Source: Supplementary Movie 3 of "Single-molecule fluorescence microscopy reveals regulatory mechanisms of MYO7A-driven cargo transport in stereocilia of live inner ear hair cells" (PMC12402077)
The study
The authors use light-sheet microscopy (diSPIM) to image single myosin molecules in live hair cells of explanted mouse utricles and saccules (vestibular organs). They ask how MYO7A, an unconventional myosin, behaves in stereocilia, the actin-based protrusions on the hair cell's apical surface.

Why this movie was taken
It tests a MYO7A fragment (motor and neck, "MYO7A-HMM") under forced dimerization. A postnatal day 2 vestibular hair cell expresses HaloTag-MYO7A-HMM-FKBP; 200 nM AP20187, a drug that links two FKBP domains, was added before imaging. A companion movie omits the drug. Sparse labelling with 0.3 nM JFX554 HaloTag ligand makes only a small portion of the molecules fluorescent. Single panel, one focal plane, apparently inverted greyscale (dark = JFX554 signal). Magenta circles, where present, are the authors' marks on selected molecules. One frame per second, 100 ms exposure, 37 °C; printed clock 0 to 299 s. Scale bar 5 µm.

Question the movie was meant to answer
How do individual MYO7A-HMM molecules behave in stereocilia when the dimerizing drug is present: do they change position, and if so, how?

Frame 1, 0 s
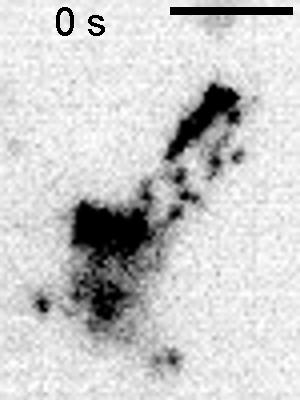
A vestibular hair cell senses head movement with its bundle of stereocilia, membrane-covered protrusions filled with parallel actin whose barbed ends face the tips. MYO7A steps toward barbed ends, so a walking molecule should climb from base to tip. A single motor head tends to let go of actin between strokes, whereas two coupled heads can alternate and keep hold. This fragment has the motor and neck but lacks the tail, which normally binds cargo and inhibits the motor. FKBP and AP20187 supply the coupling instead, so the experiment asks whether pairing the motors is enough for sustained travel inside a living stereocilium.

Already at 0 s, with the drug on board, MYO7A-HMM is distributed unevenly. It is dense at the cell apex, probably in and around the cuticular plate, and weaker in the cell body below. In the bundle, which rises about 6 µm, it fills the distal 3–4 µm of what are probably one or a few tall stereocilia, thickest at the tip. That fits tipward transport before filming, though slow turnover or uneven expression could contribute, and the signal there is too dense to resolve molecules. Elsewhere along the bundle, separate puncta, probably one or a few labelled molecules each, are sparse enough to follow. One frame cannot tell whether they are walking, diffusing or anchored.

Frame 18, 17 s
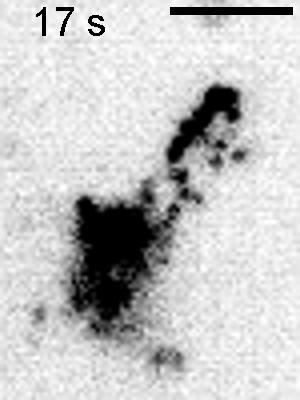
Most resolvable MYO7A-HMM molecules in the bundle hold their positions over these 17 s, so they are probably bound to the actin core. Several mid-bundle puncta and the outermost one on the shorter side return at nearly the same places, shifting by no more than about 0.2 µm; free diffusion would carry a molecule much farther. This does not rule out walking: a motor moving at about 10 nm/s would cover only 0.17 µm. The dense distal stretch also persists, with no clear gain at its tip. Puncta just below the tip on the shorter side flicker, so exchange there is uncertain.

The cell-body pool behaves differently. Its apical part changes outline within seconds, and the space between it and the deeper signal largely fills by 17 s, probably through diffusing molecules or moving compartments, though motion through focus could contribute. That makes my cuticular-plate reading too narrow: much of this signal is probably mobile cytoplasmic protein rather than protein fixed in a rigid actin mesh.

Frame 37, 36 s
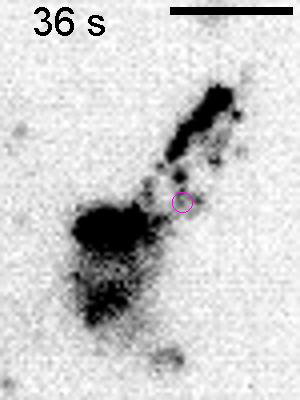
Bound and unbound MYO7A-HMM molecules seem to be exchanging on the stereocilia, but no climb is clear yet. A mid-bundle punctum and one on the shorter side hold position throughout, probably gripping actin. A neighbour just below the mid-bundle one fades after about 26 s, and the outermost punctum on the shorter side weakens from about 30 s. Both fade roughly in place, so detachment, bleaching or loss of focus fits better than a walk tipward. The dense distal stretch keeps its lower end, with no gain at its tip.

The authors now mark a faint molecule in the lower bundle, near where the faded punctum was. It may be a new arrival from the cell body, and only later frames can show whether it climbs.

In the cell body, the gap between the apical and deeper pools fills at 26 s, opens at 30 s, partly refills and reopens by 36 s. The filling I noted at 17 s was therefore a fluctuation, possibly focal. The apical band persists, so a cuticular-plate pool remains plausible.

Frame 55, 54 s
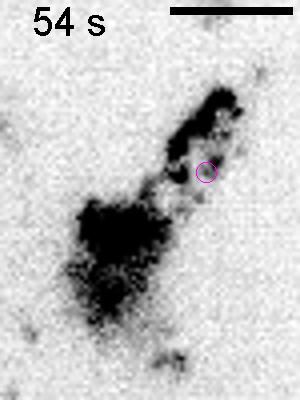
The first candidate for a tipward run of dimerized MYO7A-HMM appears, on the shorter side of the bundle. From 39 to 54 s the marked molecule shifts about 0.4 µm along the stereocilia toward the tips, most of it before 45 s, then stays nearly in place. Averaging roughly 25–30 nm/s, that suits a slow motor stepping on actin with pauses, though it is two to three times the 11 nm/s reported for dimerized human MYO7A in vitro (PMC12125552), and diffusion remains possible over so short a path. The motor darkens at 48 s and fades again, perhaps through a second molecule overlapping it or a change in focus.

The mark's jump of about 1.2 µm between 36 and 39 s, most of it in the last second, is far too fast for stepping, so the molecule probably diffused before binding, or the mark passed to another molecule.

At 51 s a MYO7A-HMM punctum appears about 1.3 µm beyond the end of the dense distal stretch, on the same line, and stays there. It arrives without a visible climb, probably by binding or coming into focus, and suggests that a taller protrusion, stereocilium or kinocilium, outreaches the dense stretch.

The mid-bundle punctum and the one just above the marked molecule barely move, so adding the drug does not set every motor travelling. The cell-body pool keeps fluctuating, and the dense stretch itself gains nothing.

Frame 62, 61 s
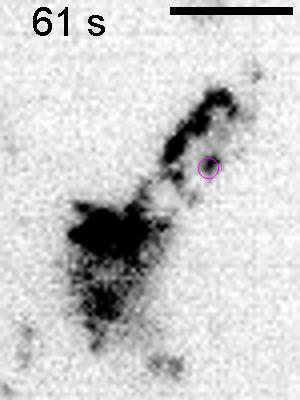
The marked MYO7A-HMM molecule makes another short advance toward the stereocilia tips, then stalls. Its mark rises about 0.2 µm, nearly all between 55 and 56 s, and holds there to 61 s. Since 39 s that adds up to roughly 0.6 µm, still averaging 25–30 nm/s. Net tipward progress with pauses favours motor stepping by a coupled pair over diffusion, which should also carry it back. The size of this one jump is near the localization limit, so it cannot give a stepping speed. Slight sample drift in the basal direction does not explain the advance, but it brings the stationary neighbour closer to the mark. By 60–61 s the two signals merge, so the darker punctum probably reflects overlap, and which molecule is being followed is less certain.

The mid-bundle punctum stays put but weakens, and the distal stretch gains nothing at its tip, even looking thinner, perhaps through bleaching or focus. The cell-body gap fills at 56–58 s and reopens, as before.

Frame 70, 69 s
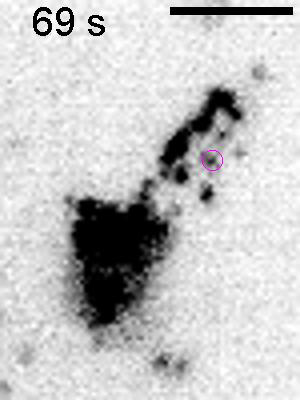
The marked MYO7A-HMM keeps edging toward the stereocilia tips, as expected of a coupled motor stepping on actin. Its mark advances about 0.35 µm in 8 s, in small increments with a pause at 64–65 s. Net progress since 39 s approaches 1 µm, still near 30 nm/s. The punctum itself shifts less, perhaps 0.1–0.2 µm, because it led the mark at 61 s. It has only reached the stationary neighbour's site, and no separate neighbour has reappeared behind it, so part of the apparent run could be a handover to that neighbour.

Lower on the shorter side, another molecule probably binds actin: a punctum darkens at 64 s and stays near there to 69 s, fading briefly at 68 s. It does not yet climb. The mid-bundle punctum is dark again, so its weakening at 61 s was not bleaching.

From 66 s the cell-body gap fills again, about as fully as at 17 and 26 s, without a matching gain in the bundle. This suggests cytoplasmic redistribution or a focal shift rather than bulk entry into stereocilia.

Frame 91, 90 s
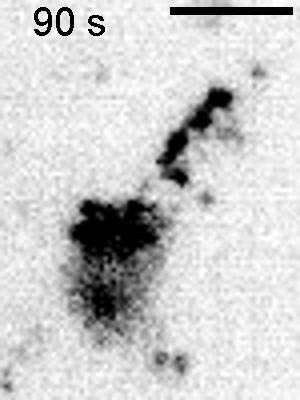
The marked MYO7A-HMM run ends without reaching a stereocilium tip. At 72 s the mark has moved another 0.2 µm tipward while the punctum beneath it has hardly moved; by 75 s, the last marked second, the punctum has caught up, gaining about 0.2 µm. A dark punctum then holds there, about 0.1–0.2 µm tipward of the site the stationary neighbour occupied before the two merged, weakens from 83 s and is lost by 85–86 s. It is probably the stalled walker, or both molecules overlapping, still bound to actin. The path from 39 s is therefore about 1 µm, though a handover to the neighbour near its end cannot be excluded. The loss in place suits bleaching or release.

The lower molecule on the shorter side fades and returns near its original site at 86–90 s without net climbing, which fits either a bound motor flickering or repeated binding. The mid-bundle punctum also stays put.

By 90 s the short-side signal beside the distal tip has disappeared, the distal stretch is thinner and the deeper cell body paler. Such widespread dimming suggests focus or bleaching more than coordinated detachment; the firm mid-bundle punctum argues against uniform loss.

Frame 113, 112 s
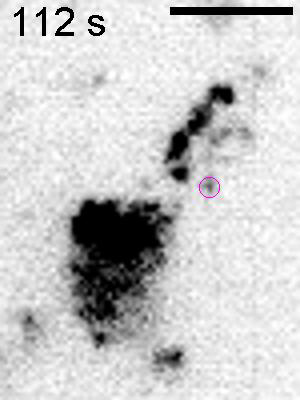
Short-side MYO7A-HMM molecules exchange or diffuse here, with only one brief, slow advance. One punctum stays within about 0.3 µm from 90 to 102 s, as an actin-bound motor would, and then its site empties. A punctum about 1.7 µm nearer the tips at 104 s is followed by signal successively closer to the base until 107 s, roughly 1.2 µm in 3 s. That is the wrong direction and far too fast for MYO7A stepping, so diffusion or successive brief binding fits.

The authors mark the punctum there at 107 s. Its mark then advances about 0.35 µm tipward by 111 s, in small increments near 90 nm/s, as a stepping motor might, but at 112 s the signal lies 0.3–0.5 µm nearer the base, undoing the gain. The mid-bundle punctum holds still, so sample drift is not the cause. The reversal suits weak attachment, diffusion near actin or a second faint molecule better than sustained stepping by a coupled pair.

Faint short-side puncta near the tip return from 101 s in changing places, which fits exchange or focus and weakens bleaching as the reason for their loss at 90 s. The distal stretch thins and partly recovers without tip gain, and the cell-body pool keeps fluctuating.

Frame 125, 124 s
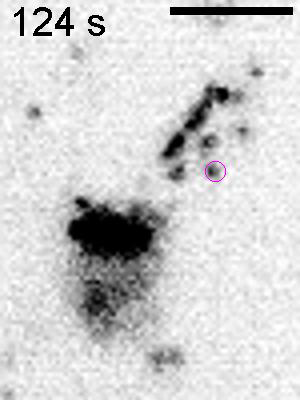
The marked MYO7A-HMM is mobile but does not make a clean run toward the tips. The basal position at 112 s lasts one second: by 113 s the punctum is back where it was at 111 s or slightly tipward, a jump of 0.4–0.6 µm that is far too fast for MYO7A stepping. It edges about 0.3 µm higher by 116 s, then sits about 0.4 µm back toward the base at 117–118 s, regains roughly 0.2–0.3 µm by 122 s and holds. The mid-bundle punctum stays in place throughout, so drift is not the cause. Compared with 111 s, the net gain by 124 s is only about 0.2 µm. These reversals suit diffusion near actin with intermittent binding, or a switch between molecules, though the last advance, about 50 nm/s, could include motor stepping.

Closer to the tips, diffuse short-side signal resolves into compact puncta by 124 s, probably molecules settling onto actin or coming into focus. Meanwhile the mid-bundle punctum fades in place from 120 s. The deeper cell-body pool fills at 116 s and then pales while the apical band persists, with no matching gain at the distal tip.

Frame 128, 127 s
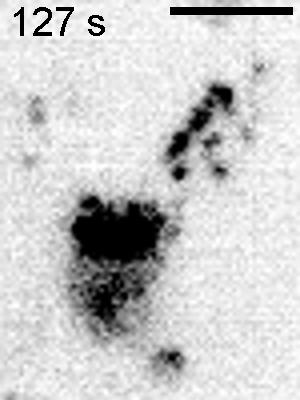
The marked MYO7A-HMM molecule pauses here, probably bound to the actin core, and is still visible when the authors drop its mark at 126 s. From 124 to 127 s its punctum shifts about 0.25 µm, mostly across the stereocilia rather than toward their tips. The distal stretch and cell apex shift the same way by roughly 0.1–0.2 µm, so tissue movement explains much of it. The modest advance before 124 s therefore has not become a sustained run, and the end of the mark cannot be taken as detachment.

The mid-bundle punctum is compact and dark again from 125 s at nearly the same site, so the fading I noted from 120 s was flicker or focus, not loss of the motor. Nearer the tips, the short-side puncta weaken or break up again, making stable settling onto actin at 124 s less convincing. The distal stretch shows no lasting tip gain, and the cell-body pool keeps fluctuating.

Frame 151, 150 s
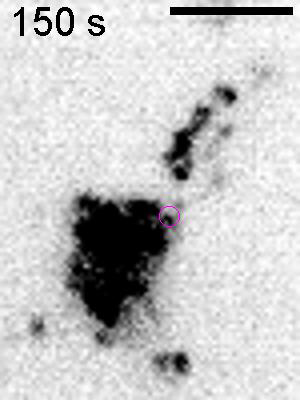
The marked short-side MYO7A-HMM from the last interval settles into a mostly stationary, probably actin-bound state instead of climbing. Its punctum stays within about 0.2 µm from 128 to 134 s, sits about 0.25 µm tipward at 135–137 s, and is back by 138 s, so it ends with no gain at 142 s, whereas stepping at 25–30 nm/s would have carried it roughly 0.4 µm. The mid-bundle punctum does not share the excursion, so it could be a short forward shift that failed to hold, or a second molecule nearby. The signal then fades in place and is lost by 146 s, with only faint signal nearby at 150 s. Puncta above it weaken too, so detachment, bleaching and focus cannot be separated. The drug may allow pairing, but binding clearly need not lead to travel.

In the distal stretch, MYO7A-HMM thins in the middle while the dark tip and mid-bundle puncta persist, so these look like the more stable sites. There is no lasting tip gain.

The authors now mark a punctum at the cell's apical edge, beside the bundle base. It may be a motor about to enter a stereocilium, but no movement is established yet. The cell-body gap fills by 142 s, partly reopens, then fills strongly at 150 s, still without a matching gain in the bundle.

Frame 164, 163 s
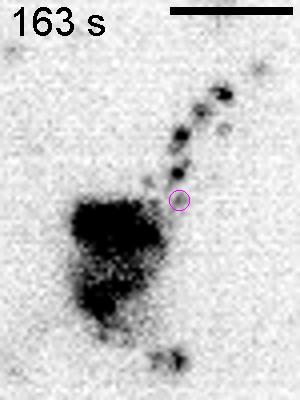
A dimerized MYO7A-HMM molecule now makes the clearest tipward run so far, starting where the stereocilia emerge from the cell apex. The marked punctum holds until 152 s, then its mark moves away from the apical edge in steps without a visible reversal. It covers about 0.8 µm by 162–163 s, or roughly 70 nm/s once moving. The mid-bundle punctum stays put, so drift is not the cause. One-way progress would fit a coupled pair stepping along actin into a stereocilium, but the speed is several times the 8–22 nm/s reported for dimerized MYO7A in vitro (PMC12125552). Warmth and bundled actin could explain some of that, as could short stretches of diffusion between bindings. The signal is also dim at the start and end, and the path is short. It remains about 1 µm short of the mid-bundle punctum. By contrast, a faint punctum on the opposite side of the bundle base shifts up and down by up to 1 µm without net gain, as diffusion or exchange would produce.

The dense distal stretch resolves into separate puncta at largely unchanged sites, suggesting anchored molecules persist while the signal between them is lost to detachment, bleaching or defocus. The tip gains nothing, and the cell-body gap reopens.

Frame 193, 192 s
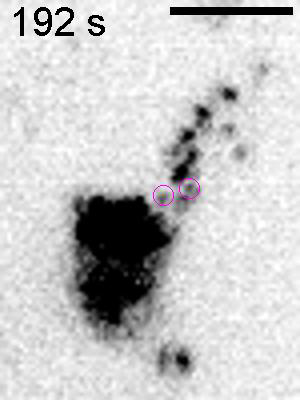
The dimerized MYO7A-HMM that left the cell apex pauses, and a separate signal later appears farther up. The punctum stays within about 0.2 µm from 163 to 186 s and darkens from 169 s, so a motor there, or two overlapping, is probably bound to actin. At 187–191 s a fainter spot separates about 0.4 µm tipward and carries the mark, while signal also remains at the old site. If that spot is the walker, it resumed after a pause of over 20 s, averaging under 20 nm/s for the interval; a second molecule binding ahead is equally possible.

A second molecule, marked from 174 s at the apical edge, advances about 0.3 µm by 192 s without a lasting reversal. At 15–20 nm/s that matches dimerized MYO7A in vitro (PMC12125552), although a small sideways tissue shift contributes and the path is short.

On the far side of the bundle, the mobile punctum rises about 1 µm between 163 and 170 s, holds to 175 s, and signal then lies nearer the tips at 176–178 s. This is faster than MYO7A stepping and follows earlier up-and-down shifts there, so diffusion with rebinding fits better than a climb. A new short-side punctum appears at about 175 s and holds still, probably anchored. The distal puncta persist without tip gain.

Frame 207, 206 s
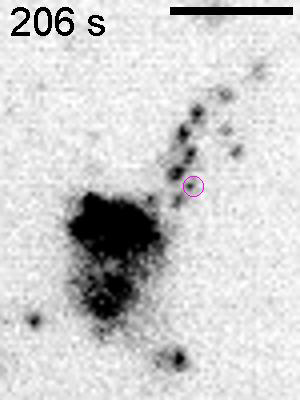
The climbing MYO7A-HMM largely stalls in the lower bundle, still well short of the tips. Its mark steps about 0.2 µm tipward by 194 s and then holds to 206 s, so a coupled motor stepping at 20 nm/s would have gone another 0.2 µm or so. By 206 s the punctum sits off-center in the mark, because the stereocilia have shifted sideways by about 0.2 µm. Signal darkens around this site at 197 s and a separate spot stays behind nearer the base, strengthening the case that two molecules overlapped.

The second marked motor, beside the apical edge, hardly moves, fades by 201 s and is unmarked by 204 s. Release, bleaching or loss of focus could each explain that; a climb does not.

Higher up, the MYO7A-HMM signal thins between discrete puncta that keep their spacing, and the short-side pair also holds, as expected of actin-bound molecules. The outer dark punctum pales only at 206 s, probably flicker. The deeper cell-body pool pales from 204 s, again without gain at the tips.

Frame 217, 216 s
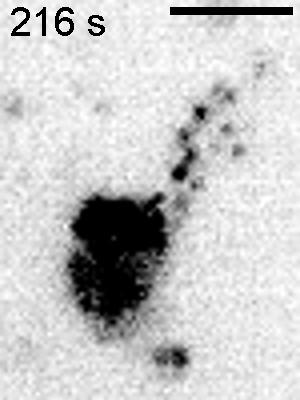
The climbing MYO7A-HMM remains stalled in the lower bundle, so pairing the motors has not carried it to a tip. Its mark gains only about 0.1 µm by 211 s and is gone by 213 s. A faint punctum still lies nearby at 216 s, about 0.2–0.3 µm from its 206 s position, but part of that is a sideways tissue shift shared by neighbouring puncta. The motor is therefore probably still on or near actin, creeping or paused, and the end of marking does not show detachment. The spot behind it becomes diffuse, as would occur if that molecule unbound, moved or defocused.

The mid-bundle punctum holds its site and darkens, and the short-side pair also stays put, supporting long-lived anchoring. The outermost distal puncta remain pale, making bleaching, release or defocus likelier than the brief flicker I suggested at 206 s.

At the apical edge, signal extends toward the bundle base by 216 s, possibly motors gathering at a stereocilium's entrance. The deeper cell body fills at the same time, so focus could contribute.

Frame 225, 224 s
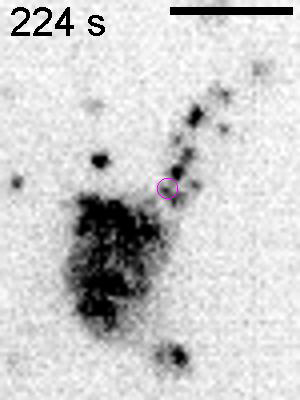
A MYO7A-HMM molecule probably enters a stereocilium here, though it has not yet made a clear run. The signal that reached toward the bundle base at 216 s separates from the apical pool by 219 s, leaving a faint punctum that the authors mark. It is sharpest at 220–221 s, where it holds still as if briefly bound to actin. By 224 s the mark is about 0.25 µm farther tipward, but the dim punctum trails in it and has itself moved less than 0.2 µm relative to the mid-bundle punctum. That is compatible with a few motor steps, and equally with diffusion near actin.

Higher up, one of the short-side pair vanishes between 221 and 223 s while its neighbour stays. Such selective, in-place loss suits bleaching or release of one or a few molecules, so long-lived anchoring there has limits.

The cell-body pool pales sharply at 224 s, even in the apical band, without a matching gain in the bundle; a focal shift could explain this as well as redistribution.

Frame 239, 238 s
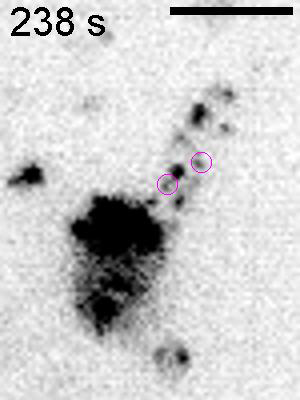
Another MYO7A-HMM molecule now makes a short tipward run, on the short-row side of the lower bundle. It starts close to where the earlier climber stalled: a punctum is seen at that site at 224–226 s, from 230 s the authors mark a spot just tipward of it, and a faint punctum is again visible at the stall site after the marked one has left. So either the stalled motor resumed beside a second molecule, or a new one bound there. The mark advances 0.6–0.7 µm along the stereocilia from 231 to 238 s without a sampled reversal, averaging roughly 90 nm/s, with most of it between 233 and 237 s. The mid-bundle punctum and the distal dark punctum barely move, so drift is not the cause. A coupled pair stepping on actin could do this, but the fastest part is well above known MYO7A speeds, so a brief diffusive shift may contribute.

The molecule entering near the bundle base does not follow. It flickers, is most compact at 231 s, and gains under 0.2 µm in 14 s, as if weakly bound or paused.

The outermost distal punctum and one just above the mid-bundle site vanish in place, and the punctum that had held beyond the dense stretch since 51 s is lost at about 227 s, suggesting bleaching, release or defocus. The apical pool becomes dense again, so the paling at 224 s was transient.

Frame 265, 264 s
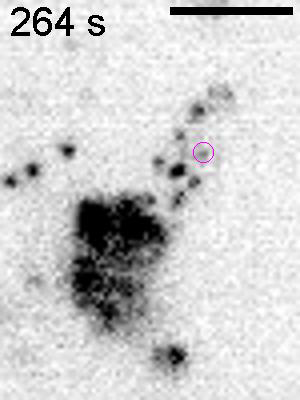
The faster of the two marked MYO7A-HMM runs slows to a creep, while the molecule that had been paused near the bundle base starts to climb. The short-side motor gains only about 0.4 µm from 238 to 264 s, roughly 15 nm/s, in small shifts with no lasting reversal and still far from the tips. That speed matches dimerized MYO7A in vitro (PMC12125552), so a coupled pair stepping on actin fits this phase well, though its punctum is faint.

The other motor's mark advances about 0.5 µm by 247 s, near 60 nm/s, until its signal merges with the stationary mid-bundle punctum, so its later fate cannot be read. That steady punctum again excludes drift.

A short-side punctum ahead of the marked motor behaves differently: between 241 and 254 s signal there appears up to about 1 µm nearer the tips and back again within seconds, as diffusion or rebinding would produce. Low on the same side, the punctum where the earlier climber stalled is still present, shifting by no more than about 0.2 µm, so that site stays occupied by a motor probably bound to actin.

Nearer the tips, the short-side punctum is lost by 260 s and the outermost signal fades, through release, bleaching or defocus, so nothing accumulates there. The apical pool breaks into patches by 264 s, without a matching gain in the bundle.

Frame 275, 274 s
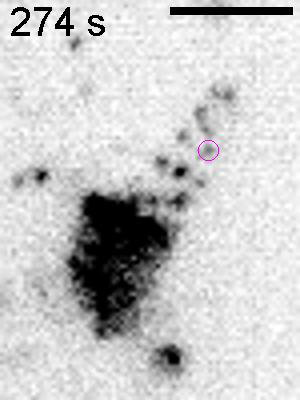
The climbing short-side MYO7A-HMM has nearly stopped, probably paused on the actin core and still well below the tips. Its mark holds until 269 s, then moves about 0.2 µm by 274 s, mostly sideways. Neighbouring puncta shift sideways by 0.1–0.2 µm too, so true tipward progress is only about 0.1 µm, near the localization limit. The punctum darkens at 272–274 s without speeding up, which could be flicker, focus or a second molecule.

Elsewhere, anchored molecules show limited lifetimes. The mid-bundle punctum persists, but the low short-side one pales, as does the distal dark one. Beyond the cell's opposite apical edge, one of three puncta disappears between 271 and 272 s, an abrupt loss suggesting bleaching or release of one or a few molecules.

At the bundle base, signal again reaches toward the apical edge by 274 s, perhaps motors at a stereocilium's entrance. The apical pool has already become continuous again by 266 s, so its patchiness was transient, and the deeper body fills by 274 s without tip gain.

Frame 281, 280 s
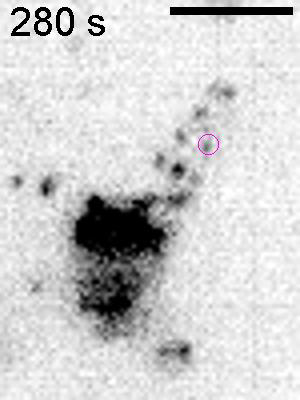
The marked MYO7A-HMM molecule makes one more small tipward shift, so it is probably still bound to actin and creeping. It sits nearly still until 278 s, then its mark advances about 0.2 µm by 279 s and holds. The mid-bundle punctum drifts slightly the same way, so the motor's own progress is nearer 0.1–0.15 µm, or about 20 nm/s averaged over the interval. A coupled pair stepping between pauses fits, but so does localization error.

The other bundle molecules keep their order and spacing, as expected of anchored motors. The low short-side punctum is almost gone, and the tip stays sparse.

Beyond the opposite apical edge, one punctum shifts about 0.4 µm basally between 276 and 277 s, while a third flickers into view and approaches it. Molecules there are therefore mobile or moving through focus, which weakens my reading of the 271–272 s loss as bleaching or release.

The apical pool condenses into a dense band by 279 s as the deeper pool pales, again without visible entry into stereocilia.

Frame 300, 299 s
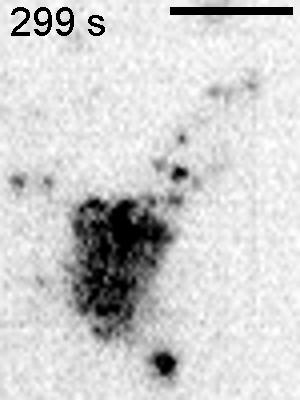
The marked MYO7A-HMM molecule resumes its climb before its signal is lost, strengthening the case for a coupled pair stepping on actin. It stalls until 286 s, then gains about 0.3 µm tipward by 293 s and a little more by 298 s, while the mid-bundle punctum drifts slightly basally. Since 231 s it has travelled roughly 1.8 µm, or 25–30 nm/s including pauses, with no lasting reversal, and the mid-bundle punctum shows no net shift over that time. It is dark at 296 s, still visible at 298 s and gone at 299 s, while the mid-bundle punctum remains; bleaching or release is likelier than general defocus.

Nearer the tips, faint signal appears up to about 0.9 µm farther out between 290 and 299 s, but it jumps outward and back within seconds, so successive brief binding or diffusion is likelier than another climber. The apical pool spreads into the deeper body at 299 s, through redistribution or focus.

Overall, with the drug present, some motors make slow, interrupted tipward runs while others stay anchored. No followed molecule visibly reaches a tip, and only a comparison without the drug can attribute the runs to dimerization.

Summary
MYO7A motors bind stereocilia actin, whose barbed ends point tipward. A single head tends to release between strokes; coupling two heads through FKBP and AP20187 should let a pair keep hold and climb. In this hair cell, MYO7A-HMM formed a large, fluctuating apical and cytoplasmic pool throughout, while bundle molecules behaved in several ways. Some stayed put, notably one mid-bundle site occupied from 0 to 299 s and a punctum beyond the dense distal stretch from 51 to 227 s. Others shifted back and forth, as at 104–124 s, on the far side at 151–170 s and on the short side at 241–254 s, suggesting diffusion or rebinding. A few made slow, interrupted tipward runs: a candidate at 39–75 s (about 1 µm), one leaving the cell apex at 152–163 s, possibly resuming at 187–194 s, and a short-row one at 231–298 s that covered about 1.8 µm. Speeds were about 15–90 nm/s, with long pauses. The densely labelled distal stretch thinned to scattered puncta by 224 s, without visible tip accumulation. Release, bleaching and defocus probably contributed in unknown proportions.

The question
Partly answered. With the drug present, some MYO7A-HMM molecules do change position, moving slowly and mostly tipward with pauses, as coupled motors stepping on actin would. The best evidence is 231–298 s (about 1.8 µm, 25–30 nm/s including pauses, with a 15 nm/s creep over 238–264 s), while the mid-bundle punctum held nearly still, excluding drift. Dimerized MYO7A in vitro moves at about 8–22 nm/s (PMC12125552), so the slow phases fit stepping, and the faster ones, such as 152–163 s (0.8 µm, 70 nm/s), are less certain. In the companion no-drug movie, marked molecules instead shifted about 0.8–1.2 µm tipward within 3–9 s and then held; no comparably long, slow run was evident. Short jumps are therefore not specific to the drug, whereas progress sustained for tens of seconds may be. This compares one cell with one cell. The 39–75 s run is weaker because a stationary neighbour overlapped it. Many other molecules stayed fixed, flickered or vanished. No followed molecule visibly reached a tip. Faint, overlapping signals leave some identities uncertain, and dimer state was not seen.

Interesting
First, the mid-bundle site stayed occupied for 300 s, flickering around 120 s, while molecules nearby came and went. The site where one climber stalled near 194 s was also still occupied about a minute after its mark was dropped. Each could be a tightly bound motor or cluster, or a site that rebinds new molecules. Occupancy is clear; the cause is not. Counting bleaching steps, or labelling in two colours to detect replacement, would help.

Second, the distal stretch lost most of its signal while the cell body stayed densely labelled. Replenishment from the cell may be slow, but the saturated display hides partial loss in the body, and HaloTag-actin, bound stably in the companion control, also lost nearly half its bundle signal in 180 s, so bleaching probably matters. The no-drug cell kept its dense tip for 200 s, so distal accumulation does not require the drug. Varying the frame interval and imaging full volumes with an actin marker would separate turnover from bleaching and focus.

Third, runs slowed or stalled in the lower bundle. Crowding, actin crosslinkers or loss of one head's grip could cause this; I am only guessing, from very few runs. Tracking many molecules with faster imaging, in normal and crosslinker-deficient bundles, would test whether pauses cluster at particular sites.

